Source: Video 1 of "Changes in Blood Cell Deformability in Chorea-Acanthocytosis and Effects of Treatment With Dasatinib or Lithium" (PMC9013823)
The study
The authors compare the deformability of blood cells from five patients with chorea-acanthocytosis (VPS13A disease) and healthy donors, and follow patients during dasatinib or lithium treatment. One method films red blood cells flowing through a microfluidic channel at low shear stress and sorts them by eye, by membrane morphology (normal-looking normocytes or thorny acanthocytes) and by whether they keep their resting shape or are deformed by the flow.

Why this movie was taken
It is one of eight example movies for this sorting; this one shows a normocyte. The donor and any treatment are not stated. The channel is 10 x 10 µm in cross-section and roughly 5 mm long; cells are tracked near its end over 435 µm. Greyscale images, with no fluorescent marker visible. Top strip: the whole field of view (scale bar 20 µm). Bottom centre: enlarged view of the cell (scale bar 10 µm). Bottom right: clock, 0 to 2680 ms, about 10 ms per distinct frame.

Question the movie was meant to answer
What shape does this cell have as it travels along the channel, and does that shape, its orientation or its position across the channel change?

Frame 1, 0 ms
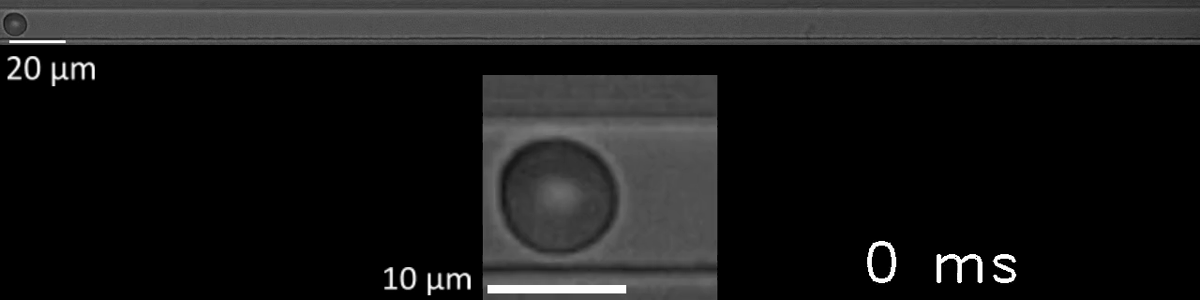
A single human red blood cell is entering the tracked stretch of a channel about 10 µm square, barely wider than itself. It has no nucleus and consists of haemoglobin solution inside a lipid bilayer, which is anchored through band 3–ankyrin and actin junctional complexes to a spectrin network. In healthy cells, excess membrane area, fluid cytoplasm and this elastic network let the disc bend and fold through capillaries narrower than its diameter, then recover. In chorea-acanthocytosis, loss of VPS13A, a lipid-transfer protein, is accompanied by altered membrane–skeleton organisation and thorny cells. The test is whether gentle shear overcomes this cell's bending and shear elasticity, or whether it travels in its resting shape.

At this moment the cell looks like an undeformed discocyte seen face-on. Its outline is smooth, nearly circular and about 8.5 µm across, with no thorns, and its paler centre fits the thin dimple of a biconcave disc, although focus can also affect that brightness. The disc's plane therefore probably lies along the flow. The cell sits near the midline, with about a micrometre of fluid on either side, and shows no bullet, parachute or slipper shape. One frame cannot tell whether it is stiff or simply weakly loaded, nor how thick it is.

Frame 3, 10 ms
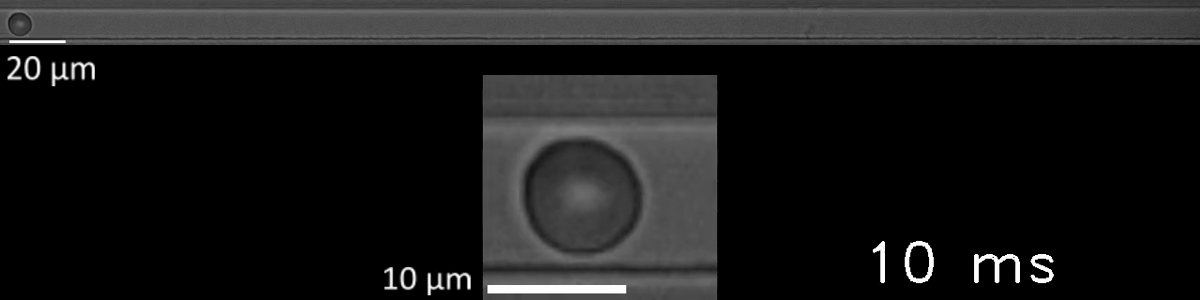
The red cell is carried passively by the fluid and keeps its resting shape. It moves about 1.7 µm in 10 ms, roughly 170 µm/s, in two nearly equal steps, so nothing suggests that it is catching on a wall. Its outline stays smooth and about 8.5 µm across, its paler centre persists, and its distance from each wall is unchanged, with the narrower gap on the lower side in this view.

At this speed, I estimate that shear in the micrometre-wide gaps exerts only about 0.1–0.2 Pa, assuming a medium about as viscous as water. Taking the spectrin network's shear modulus from other work (a few µN/m), that stress should strain a healthy cell only slightly, so a kept disc is not evidence of stiffness. Red cells typically recover shape over about 100 ms, so this interval alone is too short to show stability. However, the cell has probably already travelled millimetres of channel, so the shape may be its steady one.

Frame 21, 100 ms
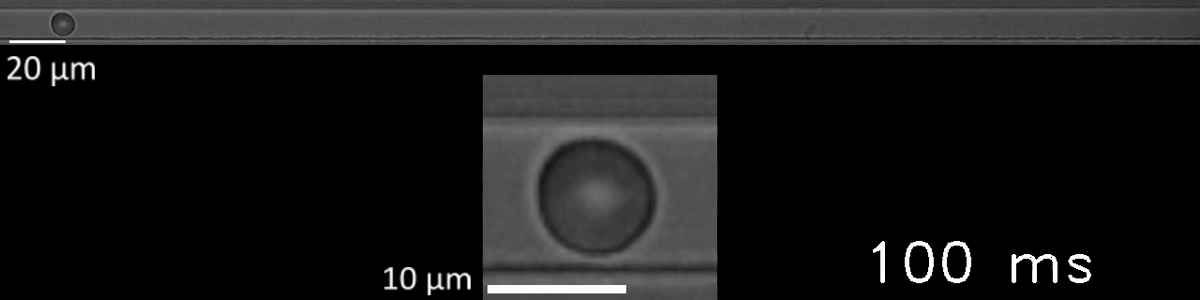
The red cell keeps its resting disc shape while the flow carries it about 15 µm, nearly two of its own diameters. It advances in even steps at about 170 µm/s, with no sign of sticking. Its outline stays smooth and about 8.5 µm both along and across the channel, so the flow is neither visibly stretching it nor folding it into a parachute or slipper.

This interval is close to the shape-recovery time measured for healthy red cells in slow flow (about 130 ms at a similar speed, PMC7303906), so an ongoing recovery from an earlier deformation should have begun to show. The constant shape therefore suggests that membrane elasticity and the weak fluid stress are already in balance.

The near-circular outline and persistent paler centre exclude a large tilt, but not a slow one: leaning a thick disc by up to roughly 20° would barely shorten it. The cell could also be rotating within its own plane, which its symmetry would hide. Its distance from each wall is unchanged, so no sideways drift is detectable yet.

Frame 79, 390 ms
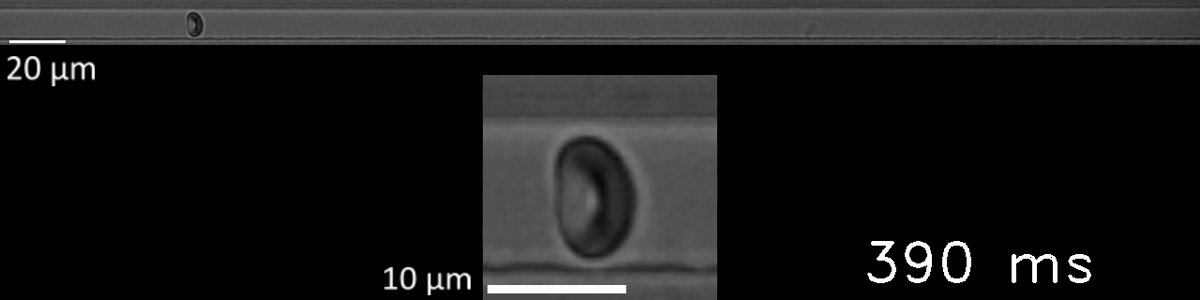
The red cell is turning out of its face-on orientation, probably as the start of a tumble. Its extent along the flow barely changes until about 200 ms, then falls faster after 300 ms, from 8.5 to about 5.8 µm. That suggests rotation about the cross-channel axis; a rigid disc 2–3 µm thick would be tilted by roughly 50°. A slight offset in depth, invisible here, could supply the uneven shear. The acceleration fits known disc tumbling, which is slowest when the disc lies along the flow.

Tilt is not the whole story. A rigid disc turning about this axis should keep its cross-channel extent, but that grows from about 8.7 to 9.1 µm, and the rear flattens while the front stays rounded with a dark crescent. The membrane may be bending or stretching slightly, perhaps into a shallow cup open to the rear. However, tilt puts the front and rear rims at different depths, so focus could produce part of this asymmetry.

The lower end leads slightly, so the axis is not exactly cross-channel. The contour stays smooth, the cell's centre keeps its cross-channel position, and its speed of about 165 µm/s makes wall contact unlikely.

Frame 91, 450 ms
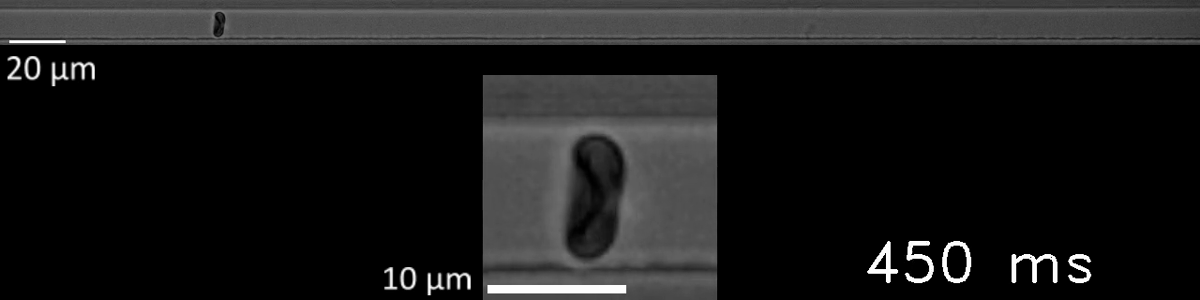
The red cell completes a roughly quarter-turn tumble, so its disc stands nearly edge-on, across the flow. Its extent along the flow falls from about 5.9 to about 4 µm by 430 ms, then rises slightly by 450 ms. At 430–440 ms both faces look straight or slightly hollowed, close to the biconcave profile expected of a discocyte from the side. A cup open to the rear should bulge at the front, so strong parachute-like bending looks unlikely and tilt probably explains most of the shortening.

The cross-channel extent peaks at about 9.4 µm, some 8% above the face-on diameter. Mild elastic widening across the channel could do this, although the longer light path through the upright rim may exaggerate it.

The lean of the cell also reverses: the lower end led on approach, but by 450 ms the upper end leads by almost 1 µm and the front is notched. The lower end lies within about half a micrometre of its wall, where fluid moves more slowly, so drag probably holds it back. The notch could be mild bending or a dimple coming into profile. The cell slows to about 145 µm/s, plausibly because it now spans slower fluid near the walls.

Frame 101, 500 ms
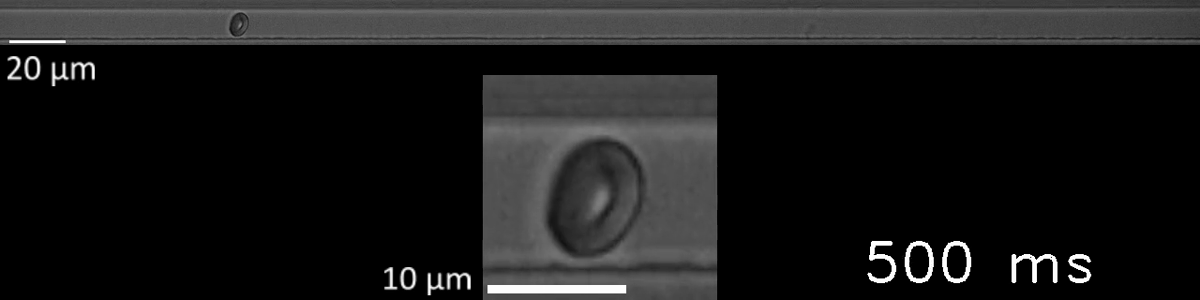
The red cell tumbles away from edge-on and presents a broad face again. Its extent along the flow grows steadily from about 4.5 to 7.2 µm in 50 ms, while its cross-channel extent falls back from about 9.4 to 8.9 µm. For a rigid disc about 2.5 µm thick, the lengthening implies roughly 30° of rotation. The disc has probably passed edge-on rather than turned back: before edge-on its rear half was pale and its front dark, and now the front is pale and the rear dark, as expected if the tilt has changed sign.

The front notch is gone within 10 ms, and the V-shaped crease opens into the curved border of a single, roughly central dimple within a smooth rim. That is faster than typical elastic recovery and follows the rotation, so the notch was most likely a dimple in profile, with little bending needed. The biconcave shape thus appears intact.

The outline stays oblique, its upper end still leading by about 1 µm, consistent with greater drag near the lower wall. Speed remains about 145 µm/s, with no clear sideways shift.

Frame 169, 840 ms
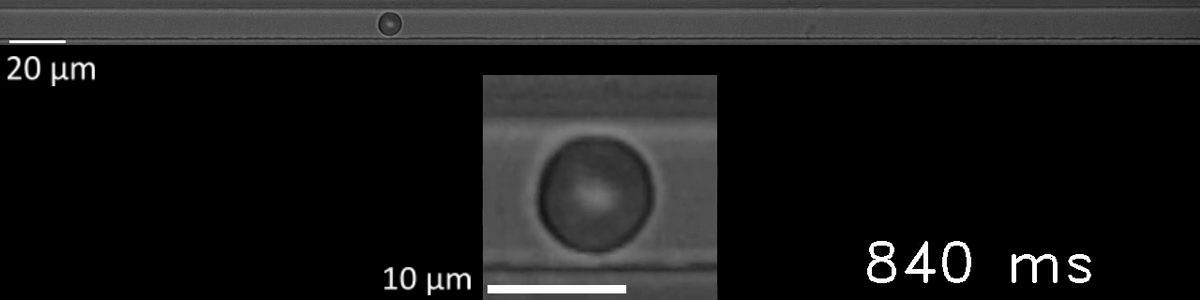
The red cell finishes its turn and returns to the face-on discocyte view it started with, probably after a half-turn, since its pale side switched from rear to front as it passed edge-on. Its extent along the flow rises from about 7 to 8 µm by 555 ms, then creeps to about 8.5 µm by 725 ms and holds to 840 ms. The oblique outline fades to a smooth circle with a pale, central dimple.

This slow-fast-slow course is roughly symmetrical about edge-on, as expected of a tumbling near-rigid disc: the flow turns it fastest when it stands across the stream and slowest when it lies along it. The apparent halt probably hides slow rotation: tilts up to roughly 20° barely shorten the outline, and the dark-rear, pale-front shading left by the turn is still fading.

The cross-channel extent returns to about 8.6 µm, so any widening near edge-on was reversible. With no lasting distortion visible, the membrane skeleton probably kept its biconcave shape while orientation changed, though elastic recovery from mild bending remains possible. Speed averages about 160 µm/s, and the cell's centre shifts by no more than about 0.2 µm sideways.

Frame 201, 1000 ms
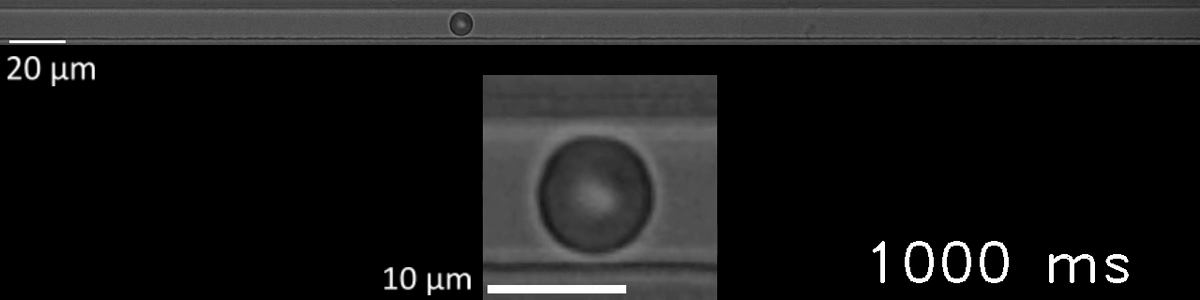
The red cell remains a face-on discocyte while the flow carries it another 26 µm, about three of its diameters, at a steady 160 µm/s or so. Its smooth outline stays near 8.5 µm in both directions and its dimple stays central, with no thorns and no measurable shift between the walls.

It has now held this view for about 275 ms since 725 ms, longer than the known shape-recovery time of roughly 100 ms. Any residual bending from the turn has therefore probably relaxed, leaving the spectrin-supported biconcave shape in balance with the weak fluid stress.

Orientation is less certain, because the cell also looked settled before its first turn. Assuming rigid-disc tumbling at a constant rate, I estimate from that turn that half-turns would recur about every 0.8 s, so this pause could simply be the slow phase. If so, shortening along the flow should resume soon; a much longer hold would favour stable alignment.

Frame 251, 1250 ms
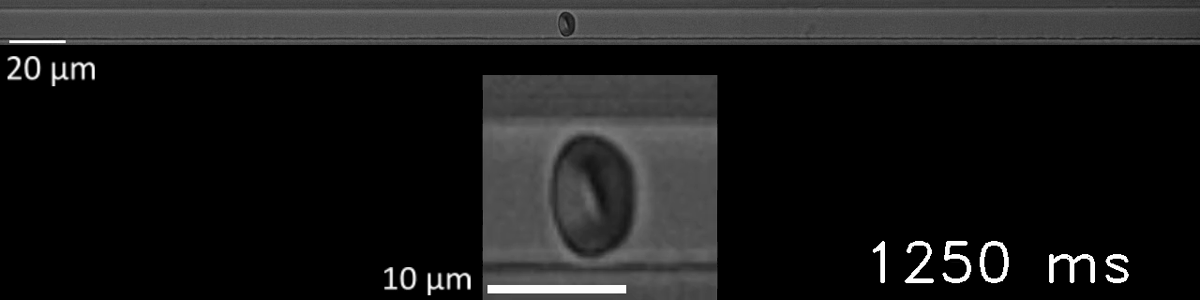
The red cell has begun a second turn, so the pause was the slow phase of a repeating tumble. Its extent along the flow holds near 8.5 µm until about 1085 ms, slips to 8.0 µm by 1165 ms, then drops to about 6 µm by 1250 ms, while its cross-channel extent grows from 8.7 to 9.1 µm, as it did on the first approach. A rigid disc would now be tilted by roughly 50–55°, much as at 390 ms. That 0.86 s repeat is close to the 0.8 s predicted and argues against stable alignment.

The dimple narrows into an oblique crease, and the lower end leads slightly. That slant is opposite to the one left after the first edge-on view, but the same as on the approach to it. An oblique rigid disc reverses its apparent slant as it rolls through face-on, which fits continued rotation better than rocking. The pale side is now the rear again, as at 390 ms, which fits the same direction of turn.

The smooth, thornless contour suggests a preserved disc, although a slightly flattened front allows mild bending. Speed is about 150 µm/s, without sideways drift.

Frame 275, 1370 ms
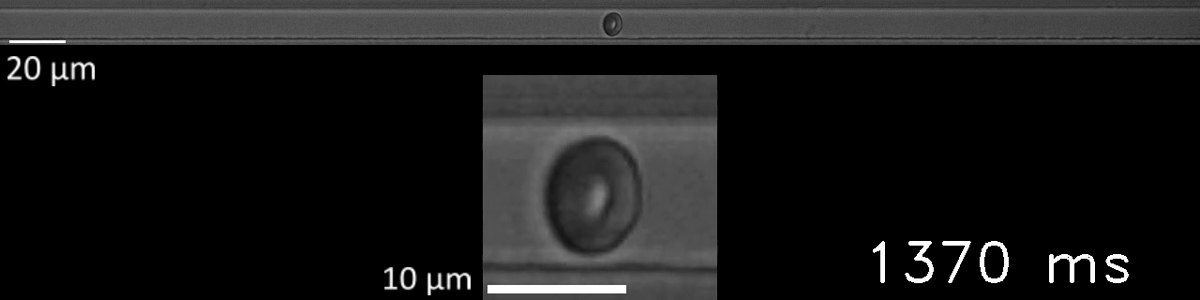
The red cell completes another passage through edge-on, probably as a repeating near-rigid tumble. Its extent along the flow falls from about 6 µm to about 3.8 µm near 1300 ms, then recovers to 7.1 µm. The two edge-on views are about 0.86 s apart and similarly thin. The pale side switches from rear to front and the dark side from front to rear, favouring continued rotation over rocking back.

The cross-channel extent again peaks near 9.5 µm and falls back to about 8.8 µm. Because this repeats with orientation, it is either a small, reversible widening of the membrane or an optical effect of the upright rim. The front hollow at 1310 ms opens into a dimple as the face returns, suggesting a preserved biconcave profile. Slight flattening of the front by 1350 ms still allows mild bending.

The slant also reverses, as it did at the first edge-on view: the lower end leads at first, the upper end afterwards. Steady oblique rotation would not do this at edge-on, so stronger drag in the narrower lower gap probably contributes. Speed dips to about 140 µm/s, without a clear sideways shift.

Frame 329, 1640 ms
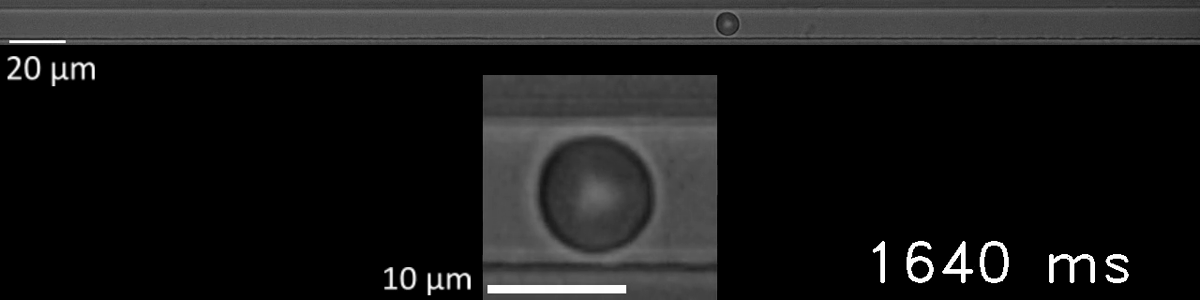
The red cell leaves its second turn and settles into the face-on discocyte view again. If both turns were half-turns in the same direction, it has completed one full tumble and shows the face it started with. Its extent along the flow rises from 7.0 µm to about 8.0 µm by 1415 ms, reaches 8.5 µm by about 1500 ms and then holds, while its cross-channel extent stays near 8.5 µm. The rise closely matches the first turn, as expected if the same flow is turning an unchanged disc.

The oblique crease has opened into a central dimple by 1415 ms and the slant fades. Two passages through edge-on have thus left no visible lasting distortion or thorns, consistent with a spectrin network holding its biconcave shape, though this does not show that the cell is stiff.

Speed is about 150 µm/s, with both wall gaps unchanged. If the 0.86 s rhythm persists, shortening should resume near 1950 ms, with edge-on near 2160 ms.

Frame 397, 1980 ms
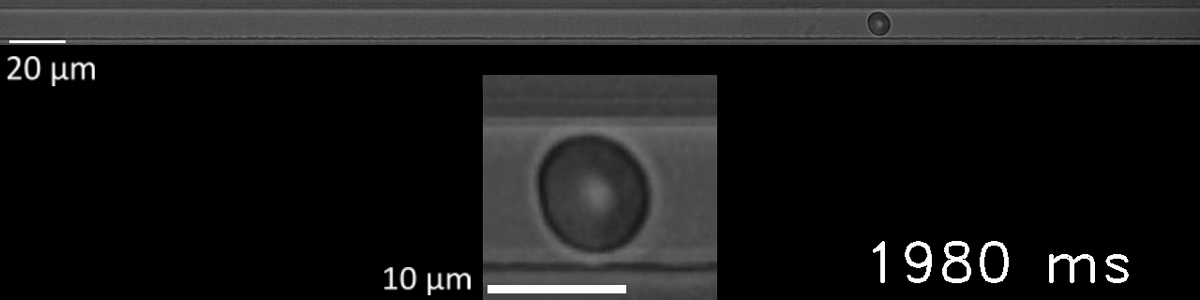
The red cell stays a near face-on discocyte for most of this interval and is now probably starting a third turn. Its extent along the flow stays near 8.5 µm and begins to fall after about 1925 ms, reaching 8.1–8.3 µm by 1980 ms, while its cross-channel extent stays near 8.7 µm. A rigid disc would be tilted by only 20–25°. The change is small, but it comes close to the predicted 1950 ms and is accompanied by a narrowing dimple, so a repeating tumble remains the best reading. The shading supports it: the front-pale pattern left by the second turn fades near 1800 ms and then reverses, as if the disc rolled slowly through face-on.

The outline has grown oblique throughout the interval, and the lower end leads, as it did on the approach to both earlier turns. Simple oblique rotation should reverse that slant each half-turn, so its return instead suggests an effect repeated on every turn, such as uneven drag from the channel walls.

The contour stays smooth and thornless, and the cell travels at about 160 µm/s with at most a 0.1 µm sideways shift. A passage through edge-on near 2160 ms would be the stronger test.

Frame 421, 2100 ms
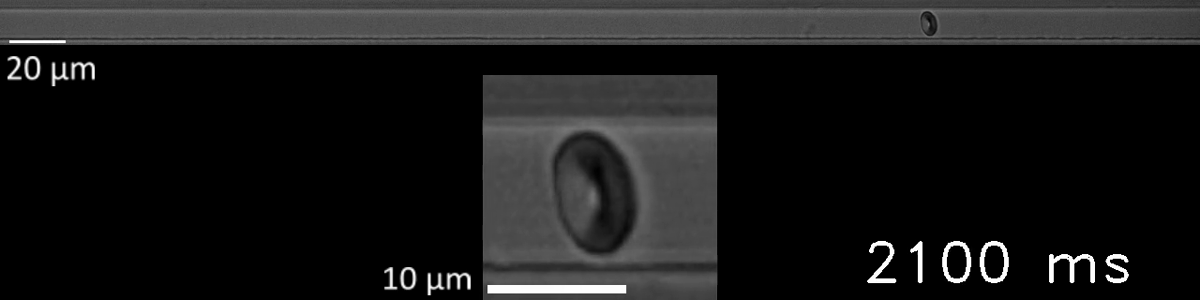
The red cell has clearly entered a third turn, which strengthens the case for a regular tumble. Its extent along the flow shrinks slowly at first, from about 8.1 to 7.6 µm by 2040 ms, then faster to about 6.1 µm by 2100 ms. A rigid disc would be tilted by roughly 50°, a stage it reached about 0.85 s earlier in the second turn. Its cross-channel extent again grows with the tilt, from 8.7 to 9.1 µm. The flow is probably turning an essentially unchanged disc again.

The rear half pales while a dark band deepens at the front, as at the start of the previous turns. This favours rotation in the same direction each time, though focus also shapes this contrast. Its curved dark band and flatter rear resemble the first approach more closely than the straight crease of the second. That is expected if the cell has two slightly different faces and a full tumble, two half-turns, brings the first one back.

The contour stays smooth and thornless; the flatter rear still permits mild bending. The lower end leads again, by more than before. Speed is about 150 µm/s, without sideways drift, and edge-on near 2160 ms remains the prediction.

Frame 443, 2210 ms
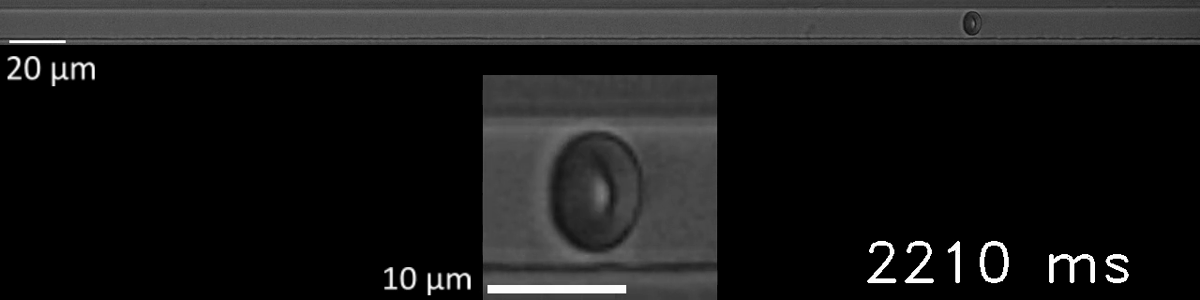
The red cell passes edge-on a third time, supporting a regular tumble driven by the flow. Its extent along the flow falls from about 6 µm to about 4.4 µm near 2155 ms, then recovers to about 7 µm; its cross-channel extent again peaks near 9.4 µm. The passage comes within about 10 ms of the prediction, some 0.85 s after the second.

Near edge-on, the cell shows two thick, rounded ends and a narrower waist, the profile expected of a biconcave disc; the dimple then reopens. The pale side again switches from rear to front, favouring rotation in the same direction. Healthy red cells are known to tumble like rigid bodies when shear stress is below roughly 0.05–0.1 Pa (PMC8767062), though mild bending remains possible.

The slant swings the same way as before, but it starts with the lower end more than 1 µm ahead and ends almost upright. The cell has crept about 0.1–0.2 µm toward the upper wall, so its gaps are now nearly equal. Drag in a narrower lower gap therefore cannot be the whole explanation; a varying rotation axis may contribute. Speed dips to about 140 µm/s.

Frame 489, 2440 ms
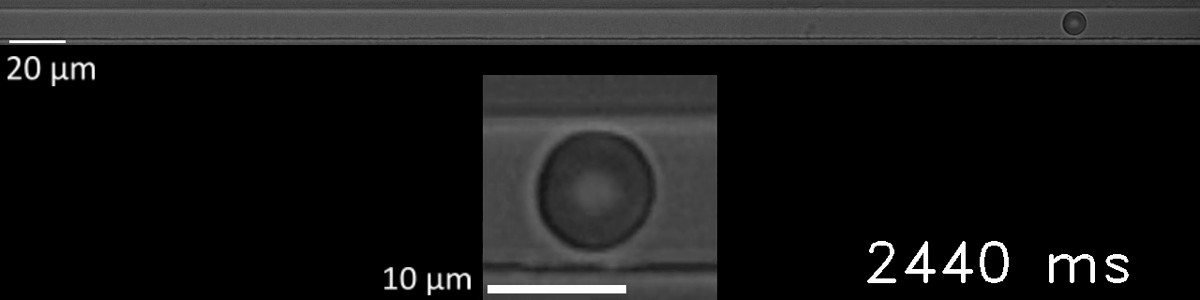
The red cell finishes its third turn and settles back into the slow, face-on phase of its tumble. Its extent along the flow rises from about 7 to 7.9 µm by 2250 ms, reaches about 8.4 µm by 2325 ms and then holds near 8.5 µm, while its cross-channel extent stays near 8.8 µm. The dimple rounds and centres, and the contour stays smooth and thornless. If each half-turn went the same way, the cell now shows the face opposite its starting one.

The full tumble would take about 1.7 s. Treating the cell as a rigid disc in simple shear, I estimate an effective shear rate of only 10–15 per second, although the walls make this rough. A small offset from the channel's mid-depth could supply it, and such gentle loading fits a spectrin-supported disc turning without visible lasting deformation.

The cell's centre now lies on the channel midline, with about a micrometre of fluid on each side; it entered about 0.3 µm nearer the lower wall. Slow migration toward the centre is one possible cause. Speed recovers to about 160 µm/s. The next marked shortening would be due near 2800 ms if the rhythm holds.

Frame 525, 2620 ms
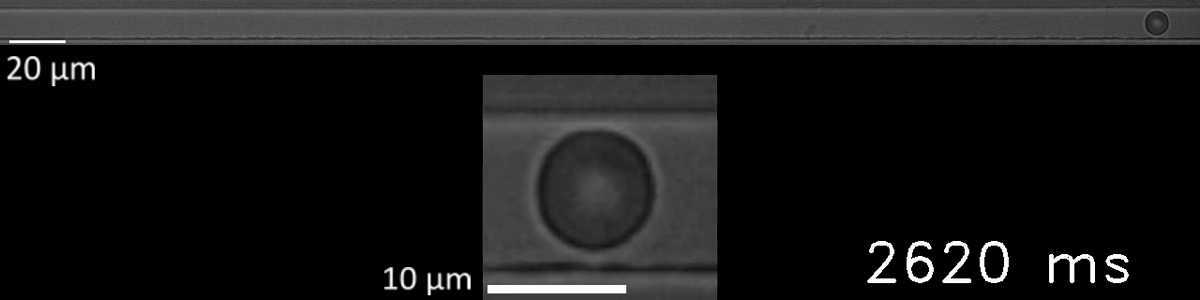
The red cell shows no measurable change in shape, as expected in the slow phase of its tumble. Its outline stays smooth and thornless, about 8.6 µm along the flow and 8.8 µm across it, with the pale dimple central. It advances about 30 µm at a steady 165 µm/s or so, staying near the channel midline.

This stillness need not mean that rotation has stopped. If the 0.85 s rhythm persists, the disc should lie exactly face-on near 2580 ms, midway between edge-on passages. Using the rigid-disc estimate, I calculate only about 10° of turning over these 180 ms, which would shorten the outline by less than 2%. The faint shading left by the turn, darker at the rear, fades and reverses near 2540 ms, which suggests that the disc is indeed rolling slowly through face-on, although such weak contrast is only a hint.

The cell has now held this view for nearly 300 ms, still shorter than its last pause, so the hold does not argue for stable alignment. The constant biconcave appearance again suggests that membrane and skeletal elasticity balance the weak fluid stress.

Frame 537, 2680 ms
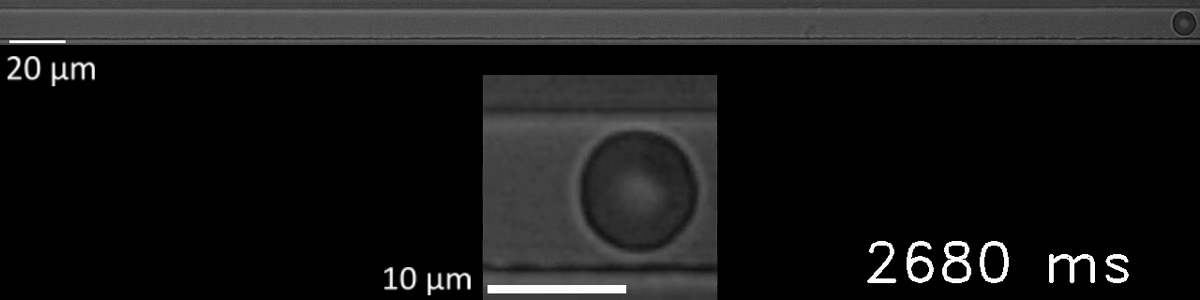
The red cell leaves the tracked stretch as a face-on discocyte, still in the slow phase of its tumble. Its outline stays smooth, thornless and about 8.5 by 8.8 µm, with a central dimple. It travels about 10 µm at a steady 165 µm/s; its late shift in the enlarged view reflects the field's edge, not acceleration. If the rhythm holds, the disc would be tilted by less than 10°, too little to see in its outline, so the expected next turn remains untested.

Over the whole passage, orientation changed while resting shape was recovered each time: the cell went edge-on three times, about 0.85 s apart, with the same biconcave appearance afterwards. Its centre moved by only about 0.3 µm, from slightly nearer the lower wall to the midline. Weak flow probably turned it without overcoming its membrane and spectrin elasticity. Each edge-on view was about 8% wider across the channel than the face-on disc, so mild, reversible deformation cannot be excluded. This fits an undeformed normocyte, but neither shows that the cell is stiff nor identifies its donor as healthy or a patient.

